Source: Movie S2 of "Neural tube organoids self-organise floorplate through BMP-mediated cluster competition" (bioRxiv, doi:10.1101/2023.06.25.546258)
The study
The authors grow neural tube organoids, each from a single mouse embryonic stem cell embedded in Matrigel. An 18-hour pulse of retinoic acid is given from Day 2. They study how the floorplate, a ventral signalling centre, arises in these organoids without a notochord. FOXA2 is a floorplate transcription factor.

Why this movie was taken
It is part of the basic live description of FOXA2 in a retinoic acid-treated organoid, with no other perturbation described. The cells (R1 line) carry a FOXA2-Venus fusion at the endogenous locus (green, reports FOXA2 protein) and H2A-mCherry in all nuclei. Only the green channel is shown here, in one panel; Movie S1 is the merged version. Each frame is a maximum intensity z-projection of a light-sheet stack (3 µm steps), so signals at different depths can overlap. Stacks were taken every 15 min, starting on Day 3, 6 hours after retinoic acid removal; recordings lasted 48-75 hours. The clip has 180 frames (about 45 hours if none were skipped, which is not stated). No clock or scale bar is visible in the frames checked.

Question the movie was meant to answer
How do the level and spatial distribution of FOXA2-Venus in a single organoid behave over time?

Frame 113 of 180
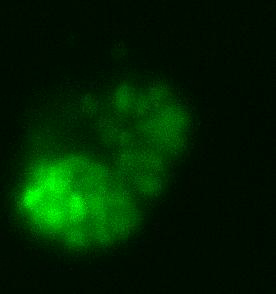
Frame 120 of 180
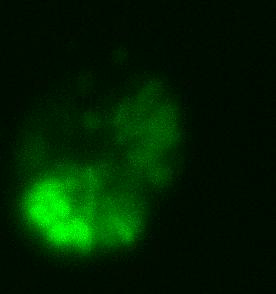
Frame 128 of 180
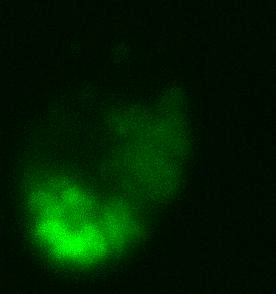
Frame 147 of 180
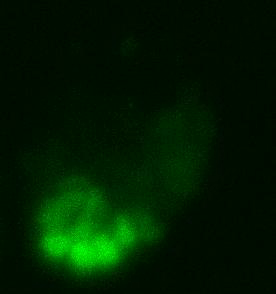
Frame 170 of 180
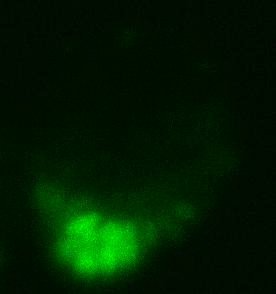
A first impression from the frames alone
Cells that held moderate FOXA2 for hours lose it together and in place. Seen: from about frame 82 to 108 these cells appear as distinct, moderately positive nuclei. By frames 120-128 they have become an almost even weak haze, which then fades to near background by frame 170 without travelling into the domain. The nuclei lose their differences while losing FOXA2, and no single cell visibly holds out. Earlier measurements put a halving at about 3.5 h between frames 128 and 147 (15 min per frame, if none were skipped), with H2A-mCherry unchanged in the merged version, so general dimming and growth dilution are insufficient. Inference: a signal shared across the tissue, or shared withdrawal of support, switches these cells off, rather than independent random failure or sorting. It also implies that moderate FOXA2 expression is reversible. Overlap and defocus could hide cell-to-cell variation.

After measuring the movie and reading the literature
A losing FOXA2 cluster gathers, evens out, fades
In one organoid, a group of moderately FOXA2-positive cells opposite the future floorplate drew together, grew more even in brightness and faded over about 15 hours while a general nuclear label stayed on; this is the cluster extinction the authors report, and the idea that all cells switch off together was contradicted by at least one losing cluster in a second organoid.

The test that the main claim needs, following single nuclei in depth, cannot be run on these projections. Synchrony between cells is therefore not shown.

What is seen is that a group loses FOXA2. Opposite the bright domain, moderately positive cells hold a steady level until about frame 104, then fall from 77-79 to about 10 grey levels by frame 165, with a half-time near 5 h. H2A-mCherry in the same mask does not fall. The winning domain dips by about a fifth to a quarter and recovers, so shared dimming may contribute, but the loser-to-winner ratio still falls to about an eighth. Growth could dilute the protein at most about twofold (inference). The same kind of loss occurs in both losing clusters of Movie S3: 3 of 3 clusters in two organoids.

The group also becomes more even. Nuclear-scale contrast halves between about frames 90 and 126, while H2A contrast and winner contrast do not fall. Dimness and compression do not explain it. It begins slightly before the fade but mostly accompanies it. The cells are also gathering at that time, as a middle chain meets a right-hand group over frames 103-116. Overlap is a natural explanation, yet simulated overlap with blur reached only 0.10, against 0.07-0.08 observed. The cause is open: overlap plus defocus plus bright cells falling first is likeliest, and true equalisation is possible.

The wording 'together and in place, with no holdout' is too strong. The cells shift, half-levels by angle spread over frames 110-147 with displacement confounding, and faint brighter patches remain. In S3 one losing cluster is halved by about frame 128 and the other at about 146; in the latter one or two nuclei stay bright over haze and spread rises. Levelling is thus clear in 1 of 3 clusters, mixed in 1 and opposite in 1. A shared signal with variable response still fits; strict simultaneity does not.

The paper already reports the event as cluster extinction. Figure 2C shows this organoid, Figure 2D plots staggered decline of S3 clusters, and the authors propose BMP with NOGGIN protection. The movies themselves test neither transcription nor BMP. What remains unreported is a small detail, the brightness spread inside one losing cluster. Tracking nuclei in the original stacks would decide whether it is biological and would exclude death and replacement.

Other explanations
1) Shared signal switching every cell off simultaneously. For: whole group fades within hours. Against: angular half-levels spread f110-147 (confounded by displacement); S3 right cluster halved by about f128, left at about f146; in S3 left, one or two nuclei stay bright over haze at f148-160 (p98/p50 1.17 -> 1.9, a check, baseline compressed by display). About 15% for strict simultaneity; a shared signal with variable response remains open. 
2) Sorting into the winner. No crossing seen; far-side integral falls about 12-fold while winner mean does not rise above its start. About 5%, but single cells were not tracked. 
3) Bleaching, focus or depth. H2A steady; winner dips by about a fifth to a quarter but recovers. Main cause 5%; could contribute. 
4) Growth dilution alone: at most 1.9-fold versus 7-fold; under 5%. 
5) Death and replacement by negative cells: bright H2A debris-like spots throughout; untested; about 10%. 
6) Compression making the haze: dimmed and re-encoded controls keep texture; about 5%.

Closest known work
Nearest: source preprint 10.1101/2023.06.25.546258 (opened): same organoid, same extinction, proposed BMP mechanism. Left as new: only the measured drop in brightness differences inside one losing cluster. PMC9399705 (opened, passages): HES5 microclusters of synchronised cells in mouse neural tube that switch high/low, mainly a model; similar in grouped switching, differs in gene, in recurrence and in Notch coupling. Not opened, search opening only: PMC11385471 (tracking differentiating mouse ES cells with Sox1/FoxA2 co-expression; different culture) and PMC545601 (many GFP fusions with half-lives of 4 h or less, so a roughly 5 h decay is unremarkable). The searches found no paper on FOXA2 levelling before loss.

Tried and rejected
Duplicate frames, background drift, saturation; low contrast or compression as cause of smoothness; dilution alone. My own first explanation, that crowding explains the levelling, was simulated and found insufficient alone (the shifts and blur were chosen by me, so this is a rough test). My first statement that levelling comes before most of the loss was wrong: the integral is already down to 0.41 when texture reaches its minimum. Tissue rotation: correlation 0.24, uninformative. Late peak counts: noise. S3 bright clusters are clipped near 165 grey levels, which hides early spread.

